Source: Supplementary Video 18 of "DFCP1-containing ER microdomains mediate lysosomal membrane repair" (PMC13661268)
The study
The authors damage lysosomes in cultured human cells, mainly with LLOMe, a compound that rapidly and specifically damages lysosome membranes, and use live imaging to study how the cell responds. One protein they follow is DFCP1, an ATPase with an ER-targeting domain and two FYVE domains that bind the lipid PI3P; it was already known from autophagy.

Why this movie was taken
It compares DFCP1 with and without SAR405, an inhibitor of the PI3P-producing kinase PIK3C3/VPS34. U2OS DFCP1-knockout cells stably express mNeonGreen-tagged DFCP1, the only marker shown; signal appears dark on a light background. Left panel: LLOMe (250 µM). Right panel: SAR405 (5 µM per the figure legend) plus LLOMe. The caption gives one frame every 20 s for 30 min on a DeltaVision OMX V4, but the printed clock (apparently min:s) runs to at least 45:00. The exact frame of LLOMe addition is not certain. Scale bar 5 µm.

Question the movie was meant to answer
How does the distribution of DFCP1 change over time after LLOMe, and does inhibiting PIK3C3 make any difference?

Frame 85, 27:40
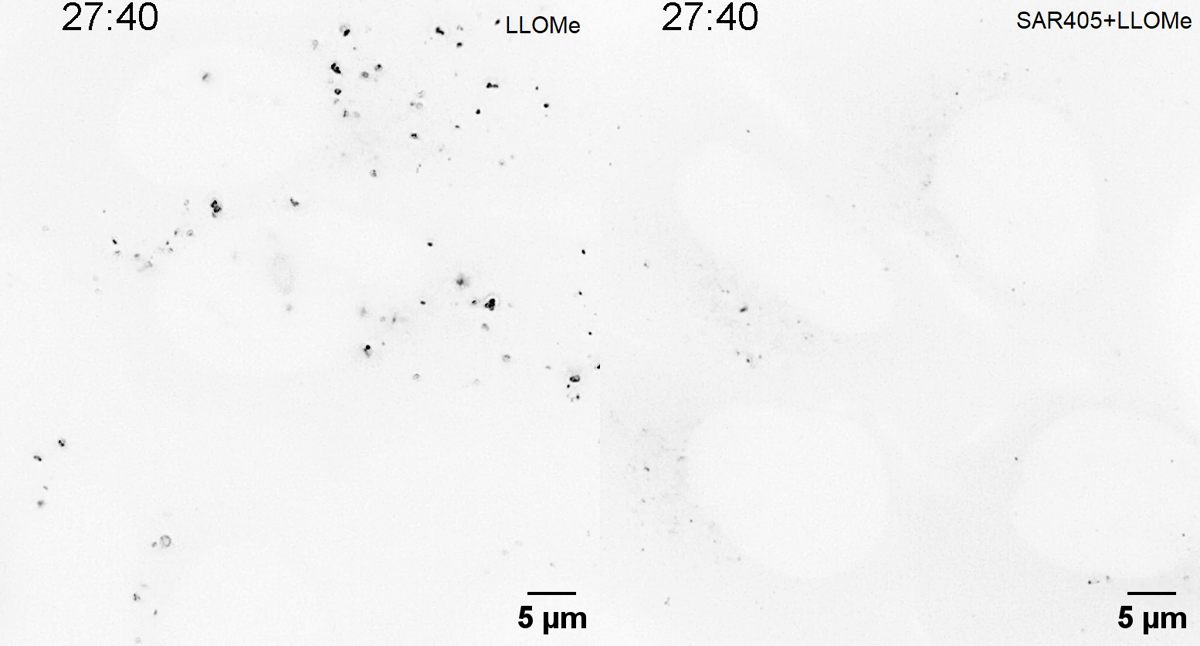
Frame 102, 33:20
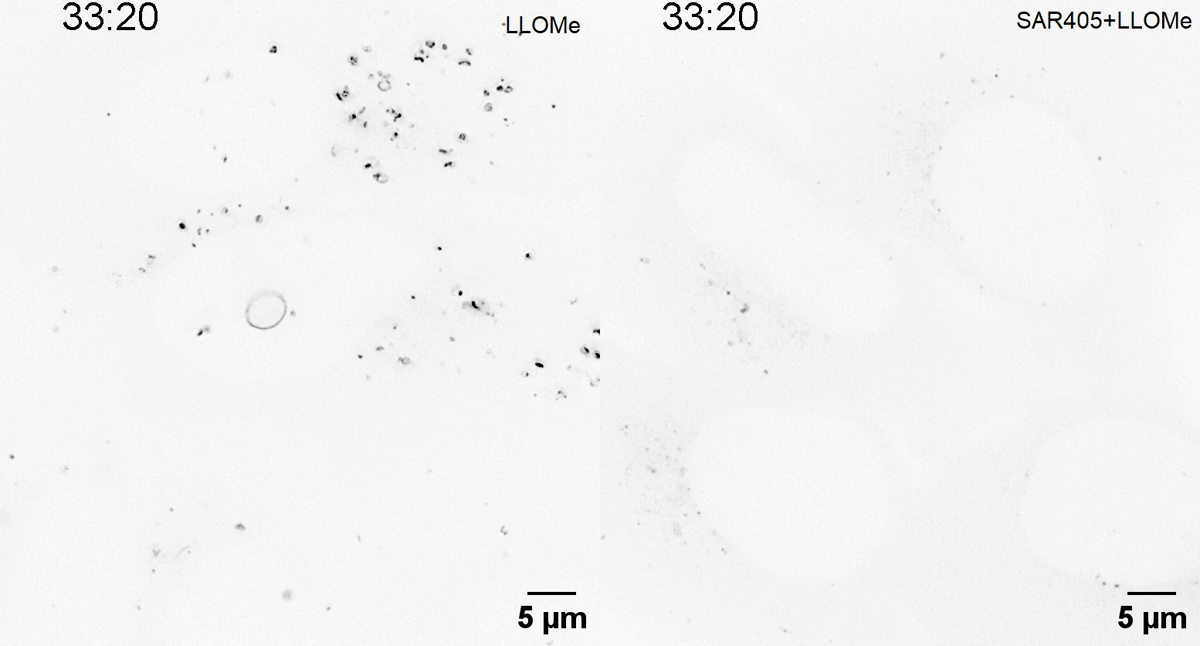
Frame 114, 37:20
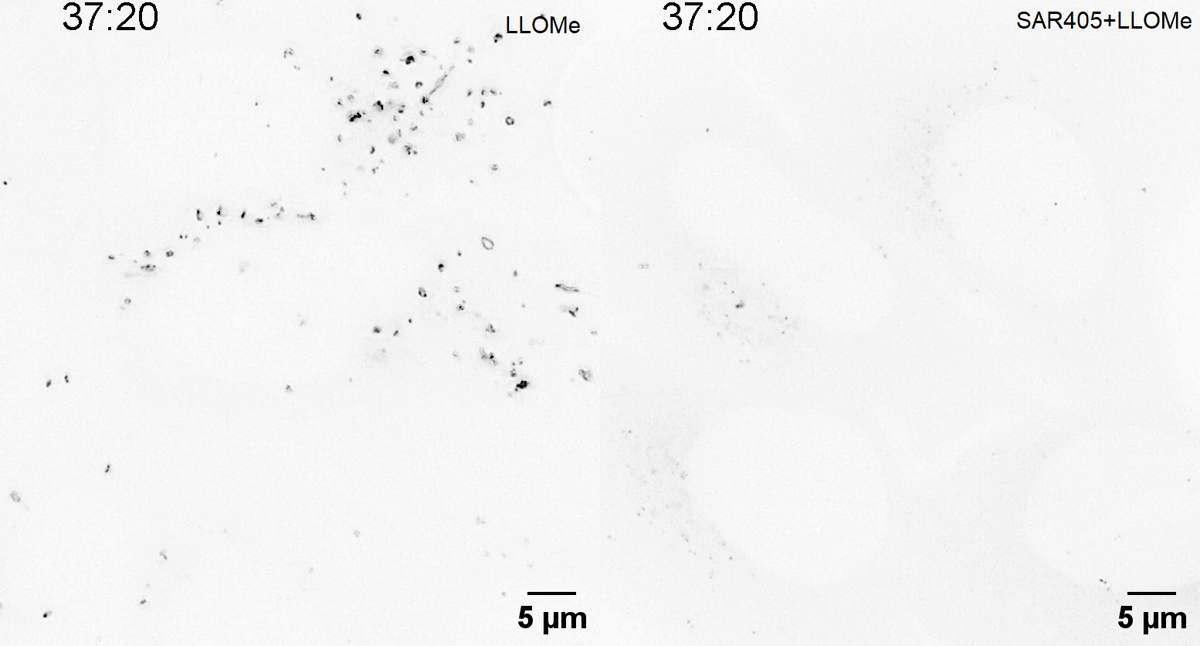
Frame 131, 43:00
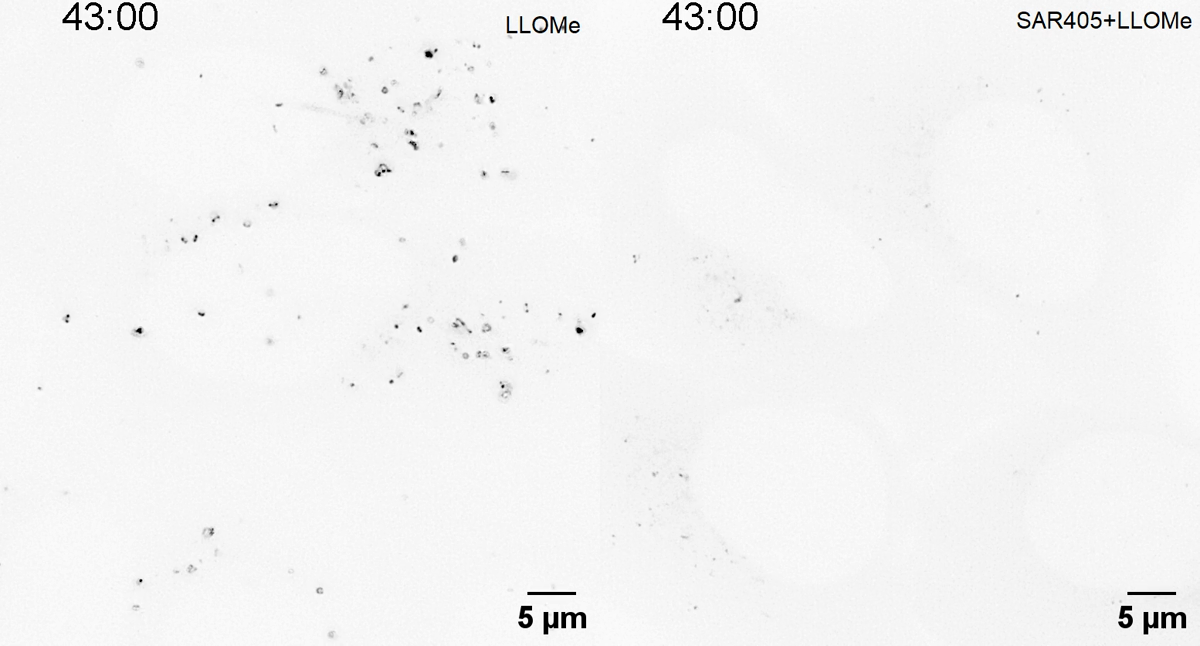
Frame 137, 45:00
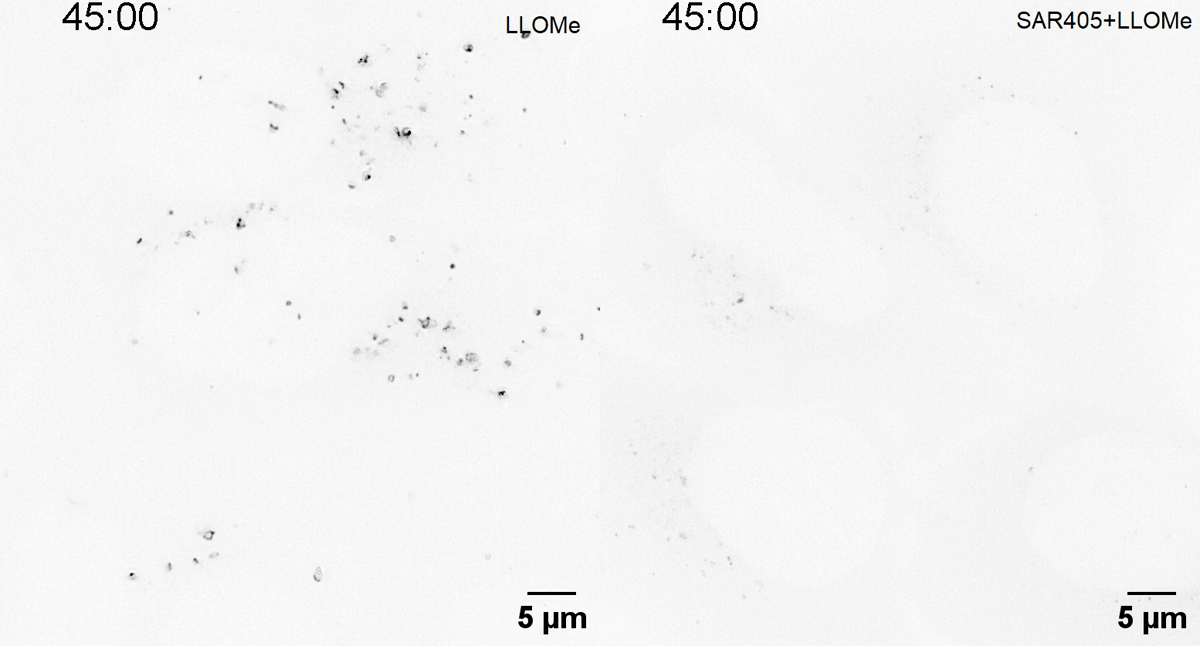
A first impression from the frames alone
DFCP1-marked lines become frequent late, as recruitment to spots declines. At least five lines at separate places appear between about 35:20 and 43:40: a line of 10 µm or more right of the middle nucleus, one in the upper group, one at the end of the row, a short one at lower right (42:20), and a faint one left of the upper group (43:00). Only a few were seen in the previous 35 minutes. In the same late period the number and brightness of spots fall. This suggests a later phase in which DFCP1-bearing membrane becomes tubular, for example during lysosome remodelling or membrane retrieval, or that ER is drawn into longer contacts. Damaged lysosomes are known from other work to form tubules after LLOMe; whether DFCP1 marks those tubules cannot be told here.

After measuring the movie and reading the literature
DFCP1-coated tubes after lysosome damage; timing unproven
After lysosomes are damaged, the repair protein DFCP1 sometimes marks thin tubes several micrometres long that lengthen, shorten and in a few cases visibly join a DFCP1-coated ring, but the idea that they belong to a late phase did not pass a chance test.

The test that the first reader's claim most needs came out against it. When detections are linked into events, 7 of 15 begin in frames 108-133 where 3.1 would be expected, and clusters at least as dense as the densest 26-frame window arise by chance in 10% of simulations. In the one other movie that reaches 45 minutes, the same window holds 2 of 12 events with LLOMe and 1 of 13 with Torin1 plus LLOMe. A late phase is therefore a suggestion only. Sorting the crops by eye leaves about 19 clear lines in the three panels, about 13 of them after frame 91, but I sorted them unblinded and after the fact.

The second half of the claim, that lines replace spots, also fails. DFCP1 signal had halved by frames 86-91, rose again when lines were commonest at 111-116, and only then fell.

What stands is the structure. In this movie one line has a bright part of 6-8 µm, and another reaches 9 µm; both shorten over successive frames. Some lines have two walls. In 3 of about 19 a DFCP1-coated ring carries a tail, with two more possible cases. One such ring in the LLOMe panel of the second movie extends and withdraws its tail at 37-38 minutes; another, in the Torin1 panel, does so at about 31 minutes. Comparable lines also occur early, at 8 minutes and at frames 71-72.

The likeliest cause is tubule formation by DFCP1-decorated endolysosomes. This is inference. Most lines show no visible attachment, and no movie with lines carries a lysosome or ER marker. The LAMP1 and SEC61β clips, one organelle each, show DFCP1 on LAMP1 vesicles and along ER, but no long line. ER strands without a tubule are the main rival. The SAR405 panel is silent, since DFCP1 is not recruited there.

Lysosomal tubules after LLOMe that extend and retract are published, mostly at 2 hours with added LRRK2. The source paper mentions tubular and ring-shaped domains with a related probe within minutes. No figure images were available, so a pictured example could have been missed; the two supplements' first pages do not show this experiment. A paper whose title ties ER to these tubules could not be opened. What may be new is DFCP1 as a marker of such lines.

Needed next: LAMP1, ER and JIP4 alongside DFCP1, with a no-LLOMe control, from 0 to 60 minutes, lines scored blind to time over many fields.

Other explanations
1. DFCP1 on stretched ER or long ER contacts with no underlying lysosomal tubule, about 0.25. For: DFCP1 is ER-bound, and most lines show no ring. Against: rings with tails and two walls.
2. Tubules of PI3P-positive endosomes or other vesicles not damaged, about 0.15. For: no marker excludes it. Against: ER binding is required for the overall DFCP1 response, though this was not tested for lines.
3. Flattened vesicles, edge-on rings or side-on caps, about 0.1 for long lines; likely for many short rods. For: a short rod becomes a ring in the LAMP1 clip. Against: 6-9 µm length and retraction.
4. Artefact: unlikely for the main lines (several frames at 20 s), but spot clusters and ring arcs make up many detector hits.
5. For the timing: chance clustering of few events, not excluded (p = 0.10); or lines being easier to see when spots are sparse, partly countered by detection of the f26 line.

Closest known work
PMC12459091 (opened in passages), nearest for the behaviour: LLOMe-treated cells including U2OS form lysosomal tubules that JIP4 extends along microtubules and RILPL1 retracts, with fission. Differs: mainly 2 h or more and exogenous LRRK2; no DFCP1 in passages read.
PMC13661268, the source (opened): tubular PI3P-probe domains and dynamic DFCP1 structures, minutes after damage.
PMC4585463 (opened in passages): VPS34 inhibition increases lysosomal tubules in U2OS; no LLOMe experiment or DFCP1 in the passages returned.
PMC9634967 ('The endoplasmic reticulum contributes to lysosomal tubulation/sorting driven by LRRK2') and PMC7673727 (the first LRRK2 tubulation paper): tried, not in the open collection. The former, by title, already links ER to these tubules and may take much of the remaining novelty.
PMC10329651, PMC5412567: search listings only.
Left as new: DFCP1 itself marking such lines at 24-45 min, including a few rings with tails.

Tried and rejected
My earlier by-eye sixfold rise (about 5 against 8-9 events) is withdrawn as evidence of timing: the tracked test gives 7 of 15 and p = 0.10. A check (same test) gave no output, so it was rerun as a check. First detector missed the f26 line near the top edge; the second finds it. In MOESM16 hits at x about 391 and 790 lie at panel edges, and MOESM15 hits repeat at fixed places early; both sets unusable for rates. The MOESM24 LLOMe panel's 2.25 detections per frame in its last four frames rest on three or four lines. Bleaching: background falls 13 to 9-10 mostly before f71, so it does not explain the late lines, but it weakens comparison of brightness over time. No consecutive frames were flagged as repeats. A check failed on import.

